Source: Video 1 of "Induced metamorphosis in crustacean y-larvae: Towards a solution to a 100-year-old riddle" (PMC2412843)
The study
Y-larvae are marine planktonic larvae whose adults have never been identified. They pass through a series of nauplius stages and then a y-cyprid, a non-feeding stage. The authors collect larvae from plankton at Sesoko Island, Okinawa, rear them, expose y-cyprids to candidate metamorphosis-inducing compounds, including the crustacean molting hormone 20-hydroxyecdysone, and record what follows by photography, video and electron microscopy.

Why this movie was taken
It introduces the living y-cyprid, the stage used in the trials. One y-cyprid is filmed by light microscopy, mounted under a cover slip, so its motions do not fully reflect those of a free animal. No stain or fluorescent marker is mentioned; colours are those of the image itself. The y-cyprid has a shield, antennules, pigmented compound eyes, a segmented thorax with appendages, and an abdomen. Single panel. The species, any hormone treatment of this individual, frame interval and scale are not stated.

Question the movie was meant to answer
What does a living y-cyprid look like, and how, if at all, do its body and appendages move?

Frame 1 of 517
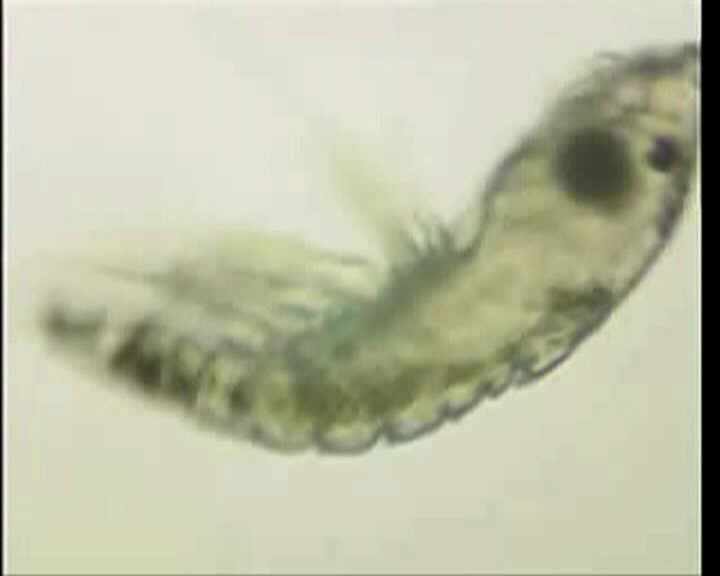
The y-cyprid is a swimming, non-feeding larva, so it must power its movement and any later metamorphosis from reserves stored in earlier stages. A shield covers its front end, which bears antennules and compound eyes. Behind lies a jointed thorax, where muscles inside stiff cuticle drive paired, bristle-fringed limbs, and then an abdomen. In related crustacean larvae such as barnacle cyprids, the thoracic limbs beat backward as paddles, while the antennules explore and grip surfaces. The movie asks which of these parts a living y-cyprid moves, and how, although the cover slip restricts it.

Here the larva lies roughly side-on, with its trunk curved toward the belly: the scalloped outer edge marks overlapping dorsal plates, whose joints let the body bend. The limbs arise on the concave side, most trailing back along the abdomen, while one blurred bundle projects outward, either caught in motion or out of focus. In the head, the large pigmented body is probably a compound eye; the smaller one could be its partner or the nauplius eye. Dense material in the trunk may be gut or stored reserves. The cuticle and body form look intact, with no sign of molting, but one frame cannot show whether the limbs are beating.

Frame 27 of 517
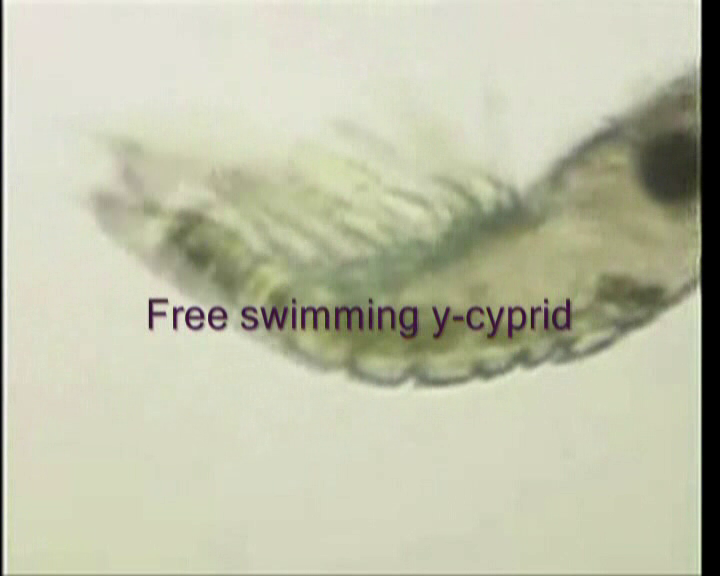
The y-cyprid is alive and actively bending its trunk. It first holds a moderate curl, then straightens, and then swings the abdomen sharply toward the belly, beginning to ease back by the current frame. The hinge is the rear thorax and abdomen, while the shielded front stays comparatively stiff. Alternating contraction of ventral flexor and dorsal extensor muscles probably drives this, with the dorsal plates sliding over one another. The scalloped outline looks smoother when the trunk is straight, although motion blur contributes; the doubled tail tip is also from fast movement, not a second structure.

The thoracic limbs move too: the outward bundle, nearly stationary at first, loses its separate position as the limbs spread into a comb-like row. This shows they can be repositioned, but not yet a regular beat. The head advances out of view, which could mean propulsion, or just the body pivoting under the cover slip.

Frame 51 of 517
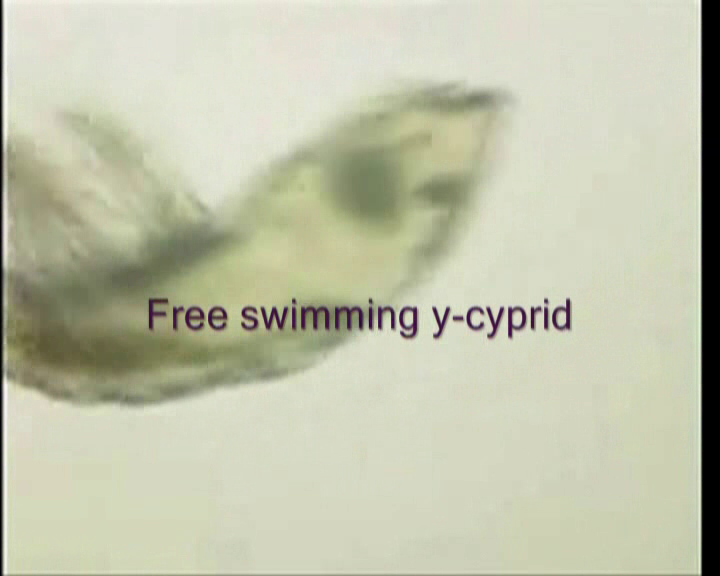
The y-cyprid has stopped large trunk strokes and holds a ventral curl while its thoracic limbs keep moving. As long as the abdomen is in view it stays flexed with only small shifts, which sustained flexor tone or the cover slip could maintain; it then leaves view, so its later behaviour is unknown. Meanwhile the front limbs flare their fine bristles outward, then gather back toward the abdomen; by the current frame a bundle again stands apart. Limb muscles can therefore act without a trunk stroke, but this is too irregular to establish a swimming rhythm.

The body also shifts tail-first by nearly half its length within a few pictures, with the visible curl unchanged. Backward-beating limbs should push it head-first, so this is probably recentring of the view or passive sliding, though a recoil is possible. The earlier head advance is thus weak evidence for propulsion.

The shielded head stays stiff, with its two pigment bodies about equally spaced. The smaller lies well forward, near the front margin, and could still be the nauplius eye or the other compound eye. No antennule extension is clear.

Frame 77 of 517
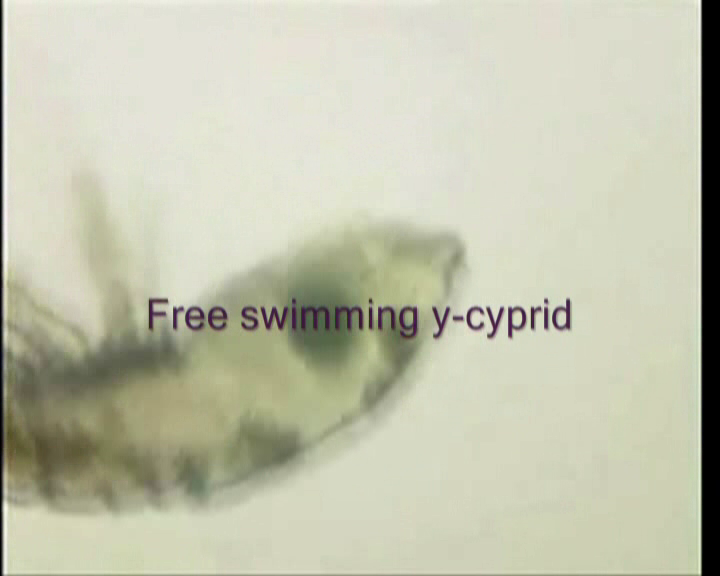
The y-cyprid now keeps its thorax quiet while its limbs stay active; the abdomen is out of view, so only the front trunk can be judged. After the earlier jump the visible body lies nearly still while a front limb bundle swings upright, tips back toward the abdomen, then stands upright again by the current frame. The bristle bases stay in a tight row on the thorax, so muscles at the limb bases probably swing the limbs without help from the front trunk. This repetition hints at strokes and recoveries, but sampling is too coarse to call it a rhythm.

With the thorax still, the overlapping dorsal plates become crisp, so their smooth outline just before was mostly motion blur. The smaller pigment body looks compact and irregular, unlike the large rounded eye, which slightly favours a nauplius eye. Fine processes show along the head's ventral margin; they could be antennular or mouthpart structures, and they do not clearly reach out.

At the end the larva abruptly pitches and loses focus, and dark patches show along its back. One of them was already visible behind the head in the opening frames, so this is existing pigment or tissue coming back into view, not new pigment.

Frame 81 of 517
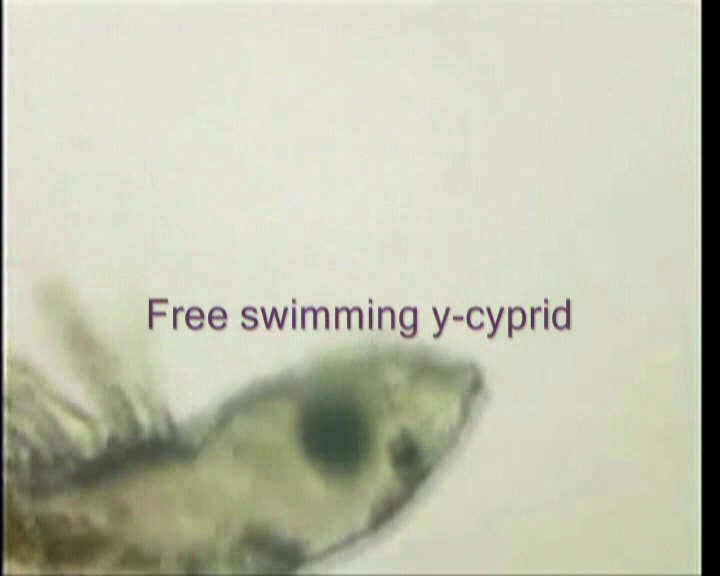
The y-cyprid keeps a largely stiff front body while its whole visible body slides quickly toward its back. The eye, the smaller pigment body and the limb bases travel together, so this is mostly whole-body displacement or movement of the view. Limb strokes could contribute, but the hidden abdomen leaves the cause open.

The upright limb bundle leans slightly farther back as the bristles behind and beside it spread. Part of that lean comes from the thorax tilting, so it is at most a small or slow limb movement, well short of a full stroke.

As the head comes back into focus, the smaller pigment body again looks compact and lobed. The dark patches along the back persist, and the largest matches a patch seen there since the opening frames, so they are probably stable pigment or tissue under the shield. The pale rim outside them could be the transparent shield edge, and is not by itself evidence of molting.

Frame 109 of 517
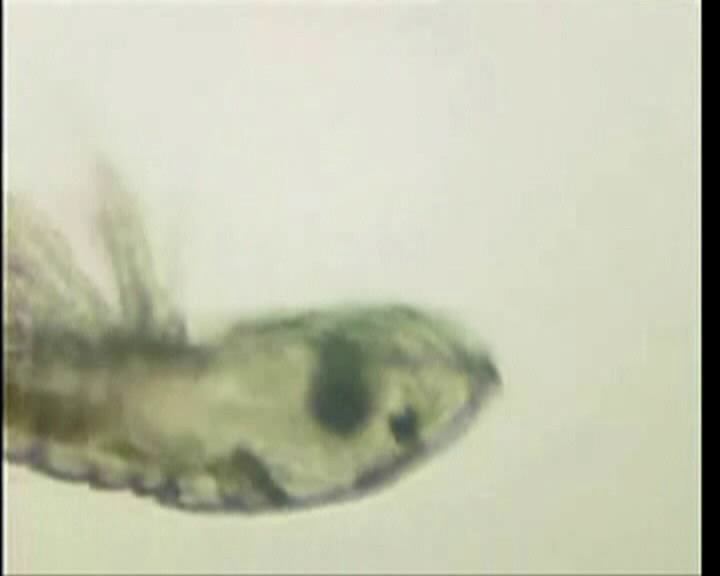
The y-cyprid keeps beating a front group of thoracic limbs while the limbs behind stay swept back toward the abdomen. The front group rises and separates into a thick bundle and finer bristles, tips back about three times, and stands upright between those swings; it leans slightly backward by the current frame. The thorax levels out meanwhile, but its tilt is too small and too steady to explain these swings, so muscles at the limb bases are probably active. Repeated reversals strengthen the case for strokes and recoveries, though their timing remains unresolved.

The larva gains no clear head-first ground: its body pitches toward the back and shifts bellyward, which could be limb reaction, rolling or recentring of the view. The large eye lengthens into two overlapping dark lobes, perhaps because a slight roll exposes the partner compound eye; that would favour the smaller lobed body being the nauplius eye. The dark patch along the back lies inside an intact margin, near where the smooth shield meets the scalloped plates, supporting internal tissue or pigment rather than molting.

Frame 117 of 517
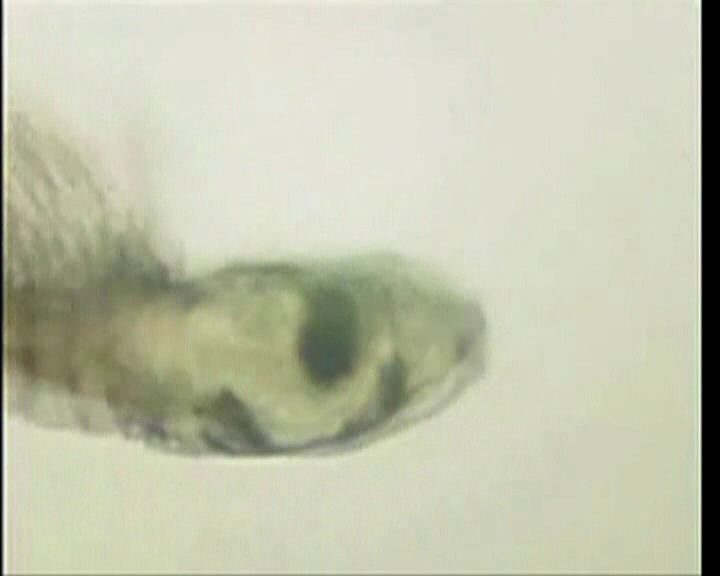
The y-cyprid repeats its limb strokes, and its body now rocks with them. The upright front bundle leans back among the hind limbs, stands up again as a fainter bundle, then sweeps back into a comb-like spread of bristles. Each backward lean comes with a blunter snout and smeared dorsal plates; when the bundle stands up, the snout sharpens and the scallops return. Limb muscles pushing against the water probably roll or pitch the stiff body in reaction, although trunk muscles could contribute. This pairing strengthens the case for real strokes, but their rate is unknown.

The larva still gains no head-first ground and mainly shifts bellyward, so these strokes do not visibly propel it under the cover slip. The pale fringe outside the plates comes and goes with the rocking, which argues against separating cuticle. The smaller pigment body is compact while the larva is steady and looks drawn out only in the blurred current frame, so that elongation is probably motion; its identity as a nauplius eye stays open.

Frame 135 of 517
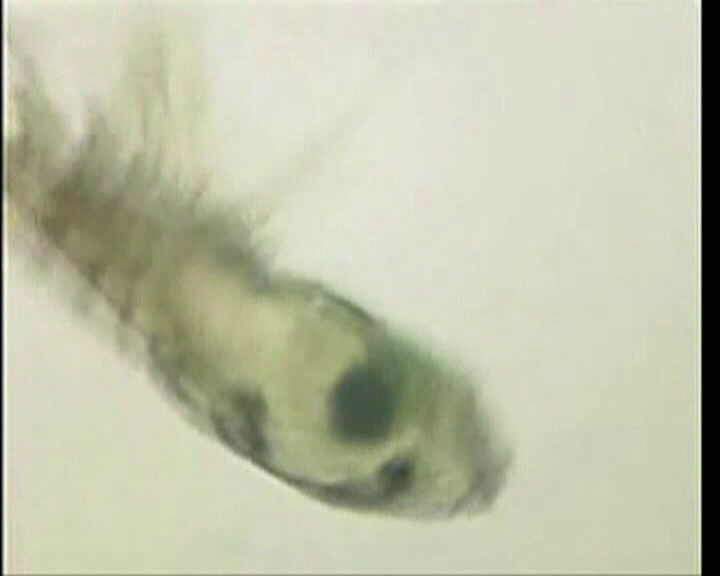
The y-cyprid holds its limbs swept back, then pitches head-first toward its back as the limb row splays. The comb of bristles changes little at first while the body rolls and tilts slightly; most of the pitch then comes quickly at the end. Because the thorax tilts too, the thick bundle's apparent rise is mostly body rotation. A long, faint process at the front of the row does swing out, and a gap opens behind the bundle, suggesting the front limbs are beginning a recovery. A limb reaction or a stroke of the hidden abdomen could drive the pitch; little forward travel results.

The roll briefly separates the large eye into a sharp body and a paler one toward the belly, which then merge again. These are probably the paired compound eyes seen through transparent tissue. With both compound eyes accounted for, the compact third spot near the front is more likely a nauplius eye.

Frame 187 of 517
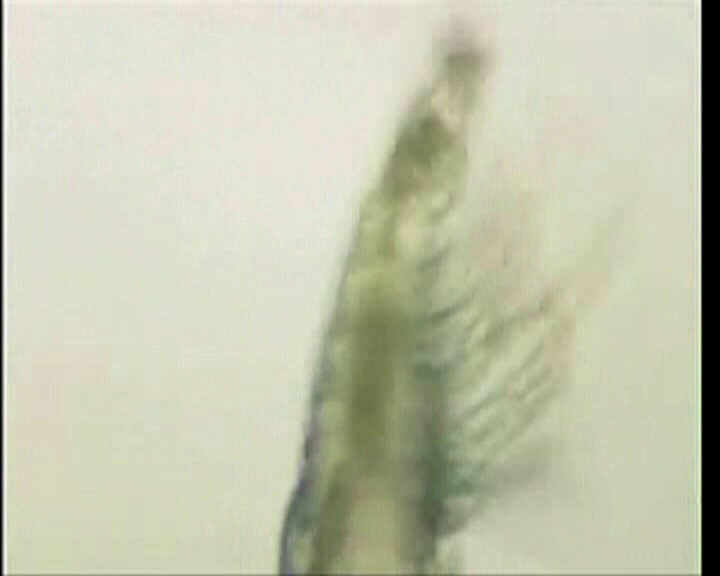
The y-cyprid now combines repeated trunk strokes with limb strokes and advances head-first. As the abdomen returns to view it flexes sharply toward the belly, flicks straight and flexes again; over the second half the trunk unbends until nearly straight, and the rear begins to curl bellyward once more. Flexor and extensor muscles probably alternate, because the bend between thorax and abdomen changes, which body rotation alone cannot explain. Meanwhile the whole animal pitches farther toward its back.

The limbs gather upright while the abdomen is flexed and splay into separate groups as it flicks straight. Later a slender front limb stands out at right angles while the others still trail, and then the row opens, probably a recovery that starts at the front. The limb bases advance steadily, even during that recovery, so limb thrust cannot be the only cause; trunk motion, gliding or a moving view may contribute. Still, this is the clearest forward progress so far, although the cover slip limits what it says about free swimming.

Before the head leaves view, the smaller pigment body is compact and separate, favouring a nauplius eye. A dense strip along the thorax is probably gut or reserves.

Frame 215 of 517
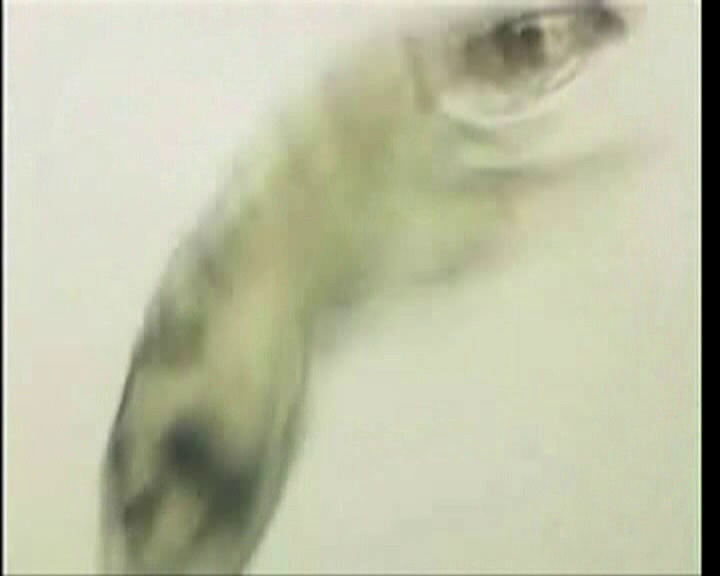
The y-cyprid runs through two combined strokes of trunk and limbs. At first the trunk stays nearly straight while the limbs swing outward in recovery and the frontmost visible bundle stands out almost at right angles. The abdomen then bends quickly toward the belly, probably by ventral flexor contraction, and the limbs fold beneath it. Pairing the two could add thrust, and the trunk does shift headward, though part of the tail's displacement is simply bending. The trunk next straightens almost completely with a front bundle again at right angles, and flexes once more as the limbs sweep back. One straightening and one limb recovery thus come before each of these flexions.

The tail end briefly looks forked during this fast motion, when the whole tail outline is doubled. Y-cyprids do carry a pair of short furcal rami on the telson (PMC9671813), but this picture does not resolve them.

By the current frame the larva has shifted tail-first, so the headward gain is lost from view; recentring or recoil could explain this. The limbs are a blurred mass and the shielded front looks broad and soft, probably from defocus and motion. The dark patches there are the compound eyes and back pigment already seen.

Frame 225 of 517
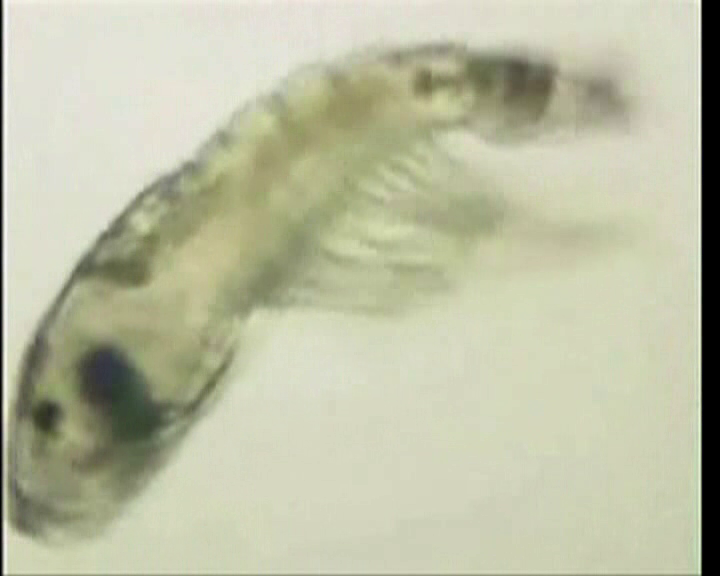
The y-cyprid couples its thoracic limbs to its abdomen through two small strokes and gains a little head-first ground. As the tail-first displacement ends, the limb row is open and the abdomen straighter. The limbs then gather as the abdomen flexes bellyward, open again as it extends, and by the current frame sweep back with renewed flexion. The bend behind the limbs changes beyond the trunk's tilt, so abdominal flexors are probably active with the limb muscles. Swinging out is likely the recovery and sweeping back the power stroke. In barnacle cyprids the bristles also fan out for power and collapse for recovery (PMC13561081), but this side view does not resolve that, and the strokes are too few to define a frequency.

The limb bases advance headward while the body pitches and drifts toward its back. Thrust could explain this, although a moving view remains possible.

With the head sharp again, the large pigment body shows two overlapping lobes, probably the paired compound eyes, and the compact spot ahead remains separate, favouring a nauplius eye.

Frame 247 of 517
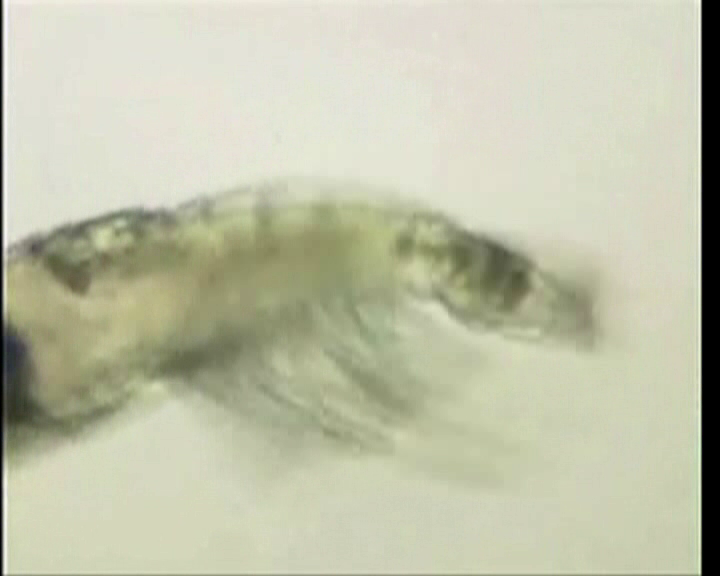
The y-cyprid runs through coupled cycles of trunk and limbs, and its limbs do not all move together. The abdomen first flexes further over the gathered limbs. A front bundle then swings out almost at right angles while the hind limbs stay folded back, so each limb group probably has some independent muscle control. As the trunk straightens, probably through its extensors, the hind limbs also open away from the abdomen. Renewed flexion begins as the hind limbs gather and the front bundle is only fading from its upright place, so the front limbs are not the first to sweep back. A second, quicker swing of the front bundle follows while the abdomen stays partly bent, and by the current frame the limbs sweep back as a comb under a well-bent trunk. The front limbs can thus repeat a beat without a full trunk extension, so the coupling is loose. A wave of beats along the row is possible but unproven.

The head leaves view, yet the dark patch behind the shield moves much less than the eye. Much of this is therefore the body pitching toward its back, with modest headward travel. The cuticle margin stays intact.

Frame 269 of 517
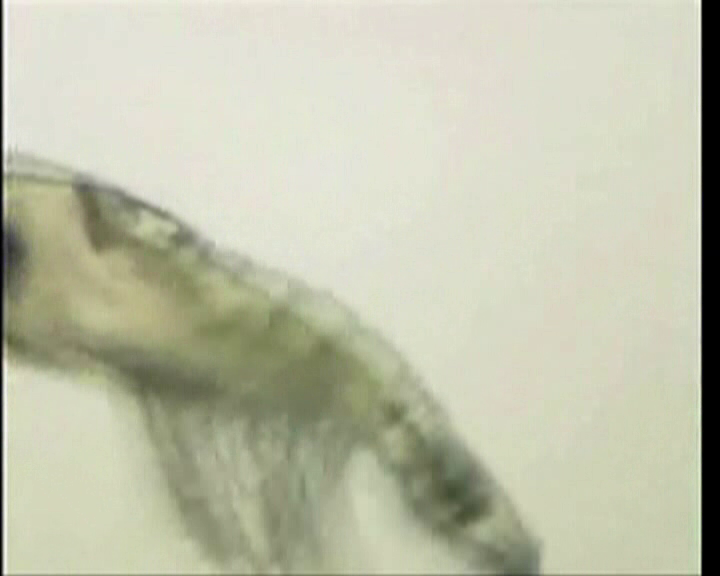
The y-cyprid makes another full trunk cycle, and its limbs now open in a clearer front-to-back order. Front bundles swing out first, almost at right angles, while the hind limbs stay folded. As the abdomen extends in a fast, blurred stroke until nearly in line with the thorax, the hind limbs spread into separate bundles. The abdomen then flexes bellyward, eases almost back into line and flexes again, probably by its ventral flexors, while the limbs sweep, stand out together and lean back. This supports a delay along the row in recovery, though a regular wave is still unproven.

The body slips slightly tail-first as the front limbs recover, fitting recoil from their forward swing, then gains some headward ground as it pitches toward its back. A moving view could add to both.

The pale, segmented rim over the thorax flattens on extension and bulges on flexion, and it fades when the back is sharp, so it is probably articulating dorsal plates with motion ghosting, not separating cuticle.

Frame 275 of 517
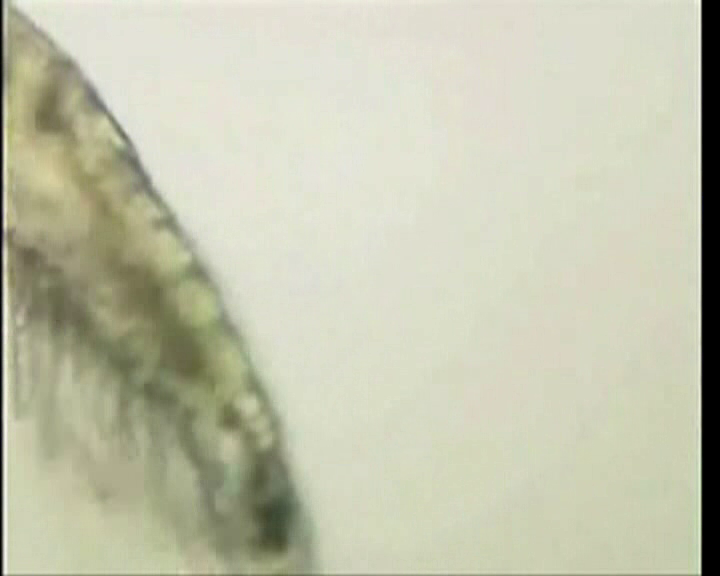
The y-cyprid drives its front limbs back in what looks like a power stroke, and its whole body pitches steeply toward its back. Because the limbs attach on the belly side, backward thrust there would tip the head backward as well as push it forward, and the trunk does advance as the eye leaves view. A moving view could add to this. The limb bristles close toward the abdomen even after allowing for the tilt, while the spread hind limbs fill the gap in front of it. The bend between thorax and abdomen changes little, so the abdomen's swing is mainly body rotation, with little new flexion.

Most of the rotation falls between two neighbouring pictures, so it is quick compared with the filming rate.

The back now shows a single sharp margin over a row of clear, segmental blocks, probably tissue under the thoracic plates. Nothing suggests molting.

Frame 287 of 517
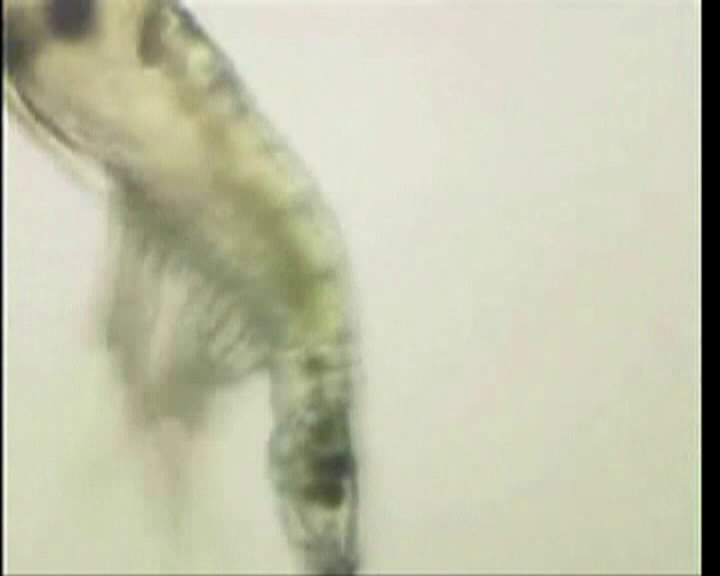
The y-cyprid follows its power stroke with a true trunk flexion, while its limbs swing out, back and out again. First the rear limbs lift off the abdomen and open a clear gap, probably in recovery. The hinge between thorax and abdomen then bends quickly: the abdomen swings bellyward while the thorax tips slightly the other way, so body rotation alone cannot explain it and ventral flexor muscles are probably shortening. The limbs sweep back to close the gap as the trunk eases slightly, then stand away again, their bristle tips gathered, as flexion deepens. The limbs therefore reverse twice around one main bend, which again argues against a fixed one-to-one coupling.

The front body shifts mostly toward its back, more than the abdomen does, and gains little along its length. A bending trunk pushing against the water could do this, though a moving view could add to it. The smooth double line under the head is probably the transparent shield's edge; nothing suggests molting.

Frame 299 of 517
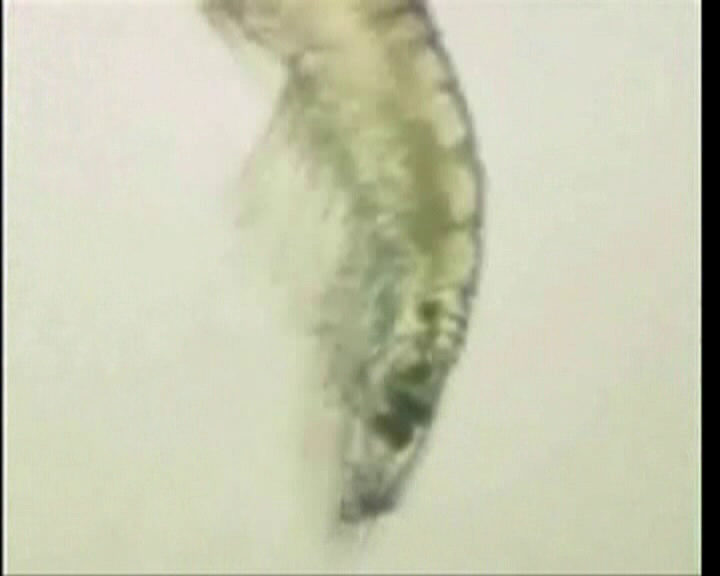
The y-cyprid runs another full trunk-and-limb cycle and ends farther headward and toward its back. The hind limbs fold onto the abdomen while a front bundle swings out almost at right angles. The abdomen then flicks back in a fast, blurred stroke until nearly in line with the thorax, probably by dorsal extensors. The front bundle stays out as the limbs behind it open into separate strands, then leans back as the abdomen flexes bellyward. The hind limbs are still clear of the abdomen when the front ones have swept back, and close last. The front-to-back delay thus recurs, making a wave along the row more likely, perhaps spreading thrust over time.

The limb bases advance mainly as the trunk flexes and the limbs sweep back, consistent with thrust, though a moving view could contribute. The bend now spreads smoothly over thorax and abdomen. Stacked at their junction are short rings, probably the three short abdominal segments that most y-cyprids carry ahead of a long telson (PMC9671813). The tail tip, sharp at last, carries fine bristles, fitting the setae of the small furcal rami.

